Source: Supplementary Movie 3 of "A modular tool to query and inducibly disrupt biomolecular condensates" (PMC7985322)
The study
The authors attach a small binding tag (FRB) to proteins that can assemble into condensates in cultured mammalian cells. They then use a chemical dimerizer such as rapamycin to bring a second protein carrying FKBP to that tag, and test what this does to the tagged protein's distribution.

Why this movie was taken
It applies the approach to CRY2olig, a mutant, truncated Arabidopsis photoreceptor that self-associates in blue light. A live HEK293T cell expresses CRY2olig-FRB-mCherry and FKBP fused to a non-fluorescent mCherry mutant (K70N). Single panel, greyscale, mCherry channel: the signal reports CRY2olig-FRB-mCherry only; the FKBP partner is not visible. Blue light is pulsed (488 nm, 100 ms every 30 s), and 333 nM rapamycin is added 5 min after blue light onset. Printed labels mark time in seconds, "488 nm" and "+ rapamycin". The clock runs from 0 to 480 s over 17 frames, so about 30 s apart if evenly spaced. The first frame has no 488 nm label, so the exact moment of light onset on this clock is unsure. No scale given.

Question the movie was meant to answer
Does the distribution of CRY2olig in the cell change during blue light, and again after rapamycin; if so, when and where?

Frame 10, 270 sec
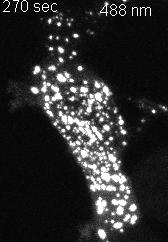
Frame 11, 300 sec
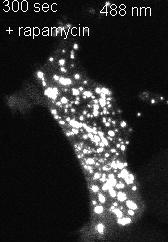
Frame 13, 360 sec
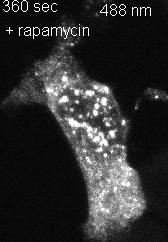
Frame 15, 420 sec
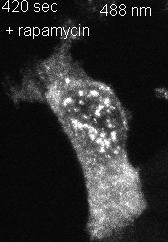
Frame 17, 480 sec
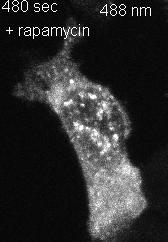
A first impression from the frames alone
Nuclear clusters outlast cytoplasmic clusters after rapamycin, though both were formed by the same light. Seen: the lower process is mostly haze by 360 s, while clusters inside the oval stay bright and fade only slowly to 480 s. Known: rapamycin is small and membrane-permeant, so slow drug entry to the nucleus is an unlikely cause. Inference: either the FKBP partner, or its drug-bound complex, reaches effective nuclear levels later, or nuclear clusters are held by extra contacts such as RNA, chromatin or speckles. The background does not predict a compartment difference. If it repeats across cells, dimerizer-driven dissolution depends on cluster environment and not only on the tagged protein.

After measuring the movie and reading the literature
Nuclear clusters dissolve later than cytoplasmic clusters
After the dissolving drug is added, light-made protein clusters in the cytoplasm vanish first and those in the nucleus later, as the paper itself says; in seven of seven cells measured in one further movie, the blocking protein also builds up on the nuclear clusters later, for a reason that is still untested.

What cannot be tested here comes first: no movie tells late arrival of the drug-bound partner from hidden binding sites in nuclear clusters, and in Movie 3 the partner is invisible.

A light-sensitive protein was clustered throughout a HEK293T cell; rapamycin then attached a blocking partner to it. The first reader saw clusters in the central oval outlast the others. In this one cell that is right. A minute after rapamycin the lower process kept 22% of its cluster signal and the oval's interior 77%; at three minutes, 10% and 51%. Saturation makes the fractions approximate, but bleaching or focus would strike both regions in the same frames. The oval looks nuclear without a marker; the chain along its lower edge may lie just outside.

Movie 4 repeats the delay in nine of nine nucleus/cytoplasm pairs and seven of seven cleaner ones, by 70-110 s. The FUS movies cannot test it.

There the partner is visible and already fills the nuclei. Its enrichment on nuclear clusters comes later in seven of seven cells, by 60-110 s at half-maximum or 20-130 s at a fixed level. A measure that ignores the cluster channel agrees in five cells, disagrees in N9, and cannot judge N3, whose cytoplasm shows no peak (taken literally, a check has N3's nuclear peak later too). So part of the delay probably lies at or before docking.

Several measurements pull the other way. Nuclear clusters in N1 gained partner by 40 s but were half lost only at 130 s; N4's docking delay shrank to 10 s under one mask shift; an earlier measure put docking in the nuclei of N4 and N5 early. Delay did not scale with partner level. And in the paper's calcium-driven version, without rapamycin, faint nuclear puncta also remain in both nuclei shown (Fig. 4f). A rapamycin sink therefore cannot be the whole story. Nuclear anchoring likely adds to it: CRY2olig overlaps a speckle marker (PMC5482817), and the parent protein's nuclear clusters last beyond three minutes in Movie 3. Movies 3 and 4 differ in tag and light interval, so they are not a clean comparison.

The source paper states the finding: nuclear clusters 'persisted for longer'. Fig. 4b shows this very cell, Supp. Fig. 4 the lag in the variant, Fig. 5b central clusters left after rapamycin. The observation is real and already reported. The later docking is all that may be new: one field, hand-drawn masks, display-scaled pixels, cause untested.

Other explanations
1) Nuclear clusters held by extra contacts (speckle, RNA, chromatin). For: CRY2olig overlaps the SC35 speckle marker (PMC5482817); the paper reports better nuclear dissolution with C9; half the interior signal remains at 180 s in Movie 3; N1's long hold; Fig. 4f. Against as sole cause: late enrichment in 7 of 7. Main cause in Movie 4 20%, in Movie 3 about 40%; contributor in Movie 3 about 65%.
2) Hidden or crowded FRB sites in nuclear clusters, so late binding without late arrival. Fits late enrichment and Fig. 4f. Part of the 'late enrichment' explanation and not separable from arrival; about 40% of it.
3) Slow rapamycin arrival behind a cytoplasmic FKBP sink. For: cells late in cytoplasm are late in nucleus (rho 0.93, n=7), which shared local drug arrival also predicts. Against: no scaling with FKBP level; Fig. 4f. About 30%.
4) Partner absent from nuclei: against in Movie 4, under 5%; untested in Movie 3.
5) Artefact: jittered masks and many cells, under 3%.
6) Persistent puncta not nuclear: about 5% for interior puncta, 40% for the Movie 3 edge chain.

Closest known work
Nearest: PMC7985322 (source, opened): states the delay itself, so only the later docking on nuclear clusters is left as possibly new. PMC5482817 (opened in passages): CRY2olig accumulates at speckle-like nuclear sites; same anchoring idea, no dimerizer dissolution by compartment. PMC5601944 (opened by keyword; probably ref. 41, inferred): only reference-list hits. PMC2845799 (opened in passages): rapamycin rerouting within seconds, no nucleus-versus-cytoplasm comparison in those passages. Other search hits seen as titles and openings only; none appeared to report it.

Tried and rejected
Bleaching, saturation, drift and masks as causes. Lack of nuclear FKBP. Scaling with FKBP level: none. A claim of equal docking-to-loss lag: withdrawn, since n=7 cannot show it and N1 contradicts it. A rapamycin sink as whole cause: weakened by Fig. 4f. Movies 1 and 2 unsuitable. N5 and N8 dropped from the stricter set for doubtful cell pairing. A check stopped on an empty bin for N1 (brightest bin); a check returned nothing and was rerun as a check. 5-SD onset times were noisy (N3, N1).

